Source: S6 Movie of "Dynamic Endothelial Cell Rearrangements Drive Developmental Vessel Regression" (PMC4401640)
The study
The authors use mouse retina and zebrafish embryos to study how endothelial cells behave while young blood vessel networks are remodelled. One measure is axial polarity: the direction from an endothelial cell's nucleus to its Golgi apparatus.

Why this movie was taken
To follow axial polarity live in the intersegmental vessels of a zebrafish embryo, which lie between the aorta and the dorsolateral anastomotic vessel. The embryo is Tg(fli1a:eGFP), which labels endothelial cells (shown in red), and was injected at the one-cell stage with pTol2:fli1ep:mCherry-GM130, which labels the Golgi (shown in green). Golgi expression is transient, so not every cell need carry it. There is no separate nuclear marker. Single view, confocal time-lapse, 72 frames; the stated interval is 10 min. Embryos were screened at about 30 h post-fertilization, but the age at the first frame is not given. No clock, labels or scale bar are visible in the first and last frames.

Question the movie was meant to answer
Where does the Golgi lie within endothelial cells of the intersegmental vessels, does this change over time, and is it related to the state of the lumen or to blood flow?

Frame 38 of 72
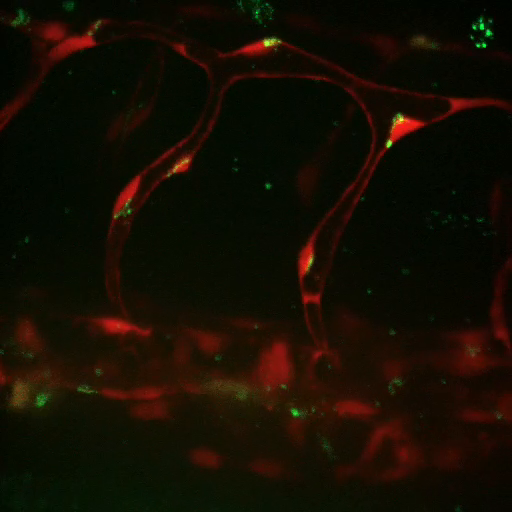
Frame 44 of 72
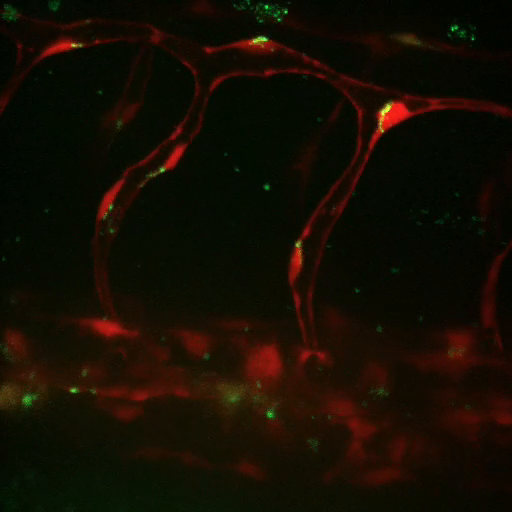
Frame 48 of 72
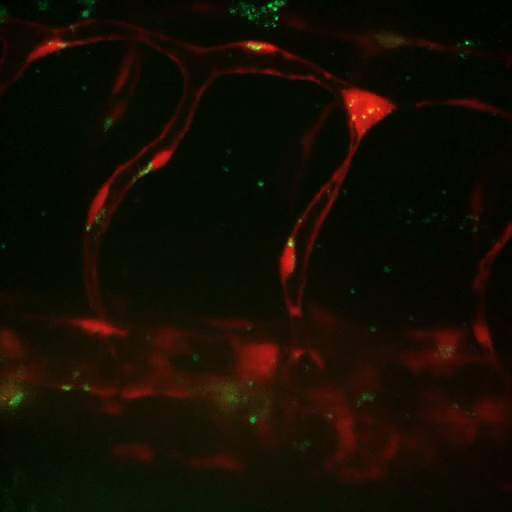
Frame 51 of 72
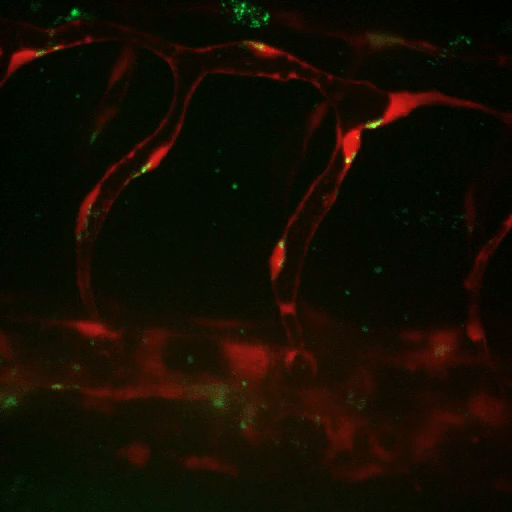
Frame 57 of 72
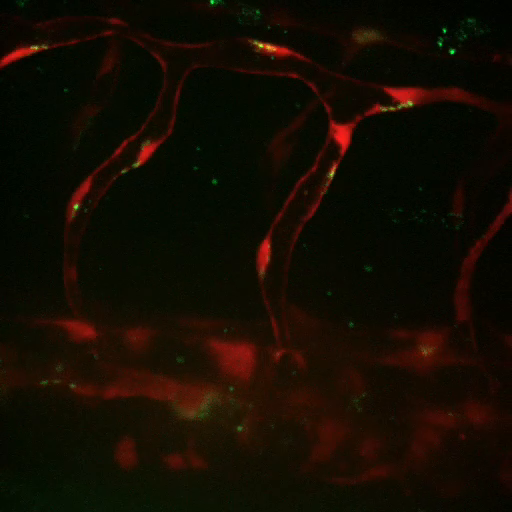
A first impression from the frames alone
Two clearings of the same stretch are followed by opposite Golgi turns. Seen: after the first septum disappears (frames 38-39), the lower cell's GM130 climbs to the dorsal end by frames 43-44. After the second septum clears (about frames 53-57), GM130 leaves the dorsal end and becomes luminal and ventral. The same cell thus goes through two similar openings with opposite outcomes. Inference: local lumen opening is not the instruction. The second opening may differ in flow direction, flow strength, duration, tube width or cell maturity. This is more informative than the final ventral alignment alone.

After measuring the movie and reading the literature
Golgi turns opposite ways around two vessel reopenings
In one wall cell of one young fish blood vessel, the Golgi moved to the back end after a first plug below it cleared and to the belly end around the clearing of a second, and the second turn began while the plug was still visible.

One cell, two closures, one turn each way: that is all the evidence, and no flow, depth or junction signal was recorded to test a cause.

Within that limit the observation is right. A bar crosses the lumen below the lower cell of the right vessel in frames 35-38 and is gone in 39. The Golgi, slightly ventral during the closure (about -6 px at 35-36), reaches the dorsal end by frame 42 and stays there to 53. A second bar spans the tube in 48-54, is broken at 55 and gone at 56. Over 53-56 the offset goes +16, +6, 0, -12, and it remains ventral to the end. Intensity cut-offs, drift and fading do not explain this.

The order of events is not quite as first described. The second turn begins at frame 54, with the bar still in place; that step is the second largest of 71 in this cell, so it is not ordinary jitter. For the first climb a lead cannot be claimed: its early step ranks 26 of 70. The Golgi also changes side four times in all, and only two of these adjoin a visible clearing; one further dorsal swing, at 22-25, falls in a period when the lower lumen is hazy.

Nor are the two openings alike. The first closure is short and the top of the vessel is open. The second starts as the cell at the top divides, and a daughter appears to fill the vessel mouth until about frame 58. So the ventral turn starts when both ends look closed, and is completed at frame 59, when both look open. The reader's inference that local clearing is not the instruction is therefore partly supported, but 'similar openings' is not.

The best account is still ordinary: an unsettled Golgi while flow is weak, then a lasting position toward the aorta once the vessel conducts. The source paper says this of the same movie and shows three stills and pooled angles (Fig 5E-F), without the closures or the reversal. Kwon and colleagues showed reversible, flow-dependent Golgi polarity within 30 min of flow onset in these vessels. Aydogan and colleagues showed collapse of unicellular lumens by dividing cells, and Lenard and colleagues repeated collapse under intermittent flow.

What is left as new is small: one cell whose Golgi turned in opposite directions around two closures, once before the plug had cleared. A leak outside the imaged plane, a brief opening between frames, pressure in the closed compartment or the neighbour's division could each account for it. Neither middle-vessel cell repeats it (0 of 2), and none of three other movies can test it.

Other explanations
1. Cue other than through-flow that acts while the tube is shut (pressure in the closed compartment, a neighbour's division, or cell rearrangement): fits the start of the second turn at f54 with both ends apparently closed. Against: 1 event; no pressure or junction marker; the division was 5 frames earlier. About 20%.
2. Golgi wandering unrelated to plugs: 2 of 4 side changes have no seen septum clearing, and the start of the first climb is within ordinary steps. Against: the second turn is the largest move in the movie and is lasting. About 15% for both turns.
3. Flow direction reversed between openings (transient venous-type at f39-53, then arterial): the upper cell's Golgi also drifts from about -20 px at f30 to about 0 at f40-47. Against: that cell is moving and about to divide; the dorsal state persists through the closed period f48-53; 2 of 2 middle-vessel cells are ventral meanwhile. About 12%.
4. Projection change or cell rotation: a continuous sequence of dorsal cap, split, lateral and ventral cap, reaching beyond the body on both sides, argues against; a single view cannot exclude it. About 5%.
5. Other or mixed, about 3%. 
Separately, the bar may not be a complete plug (single view); that would leave the turns intact but remove the 'two openings' premise.

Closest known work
Nearest: PMC4895482 (Kwon 2016, opened). Same: live Golgi in zebrafish, polarity dynamic and reversible with flow, ISV cells polarise within 30 min of flow onset, daughters repolarise within 105 min, Golgi luminal during lumen formation. Differs: flow stopped globally; no local plug and no opposite turns of one cell in the passages read.
PMC4610218 (Aydogan 2015, passages opened): mitotic rounding collapses unicellular lumens (n=10), which refill; multicellular vessels keep theirs (n=25). No Golgi.
PMC4401649 (Lenard 2015, passages opened): apical compartments collapse and reform under intermittent flow. No Golgi polarity in passages read.
PMC6294260 (Weijts 2018, passages opened): polarity against flow in arterial and venous ISVs; no collapse cycle.
Left as new: one cell with opposite Golgi turns around two local closures, the second starting before the plug clears.

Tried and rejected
Bleaching, drift, repeated frames and threshold choice as causes: rejected. 'Septum present = Golgi ventral': holds at f35-38, fails at f48-53. 'Both turns lead clearing': failed the null test for the first turn. 'The top of the vessel reopens as the Golgi turns': failed. 'The f22-25 swing had an open tube': withdrawn, lumen hazy there. Vessel-wide synchronous swing: confounded by movement and division of the upper cell, not shared by the middle vessel; the upper-cell track is rough and gives no Golgi value at f57-59. The lumen kymograph fails in late frames; the filled-run score misses the broken septum at f55, read by eye. Flow cannot be read from blood cells at this interval.

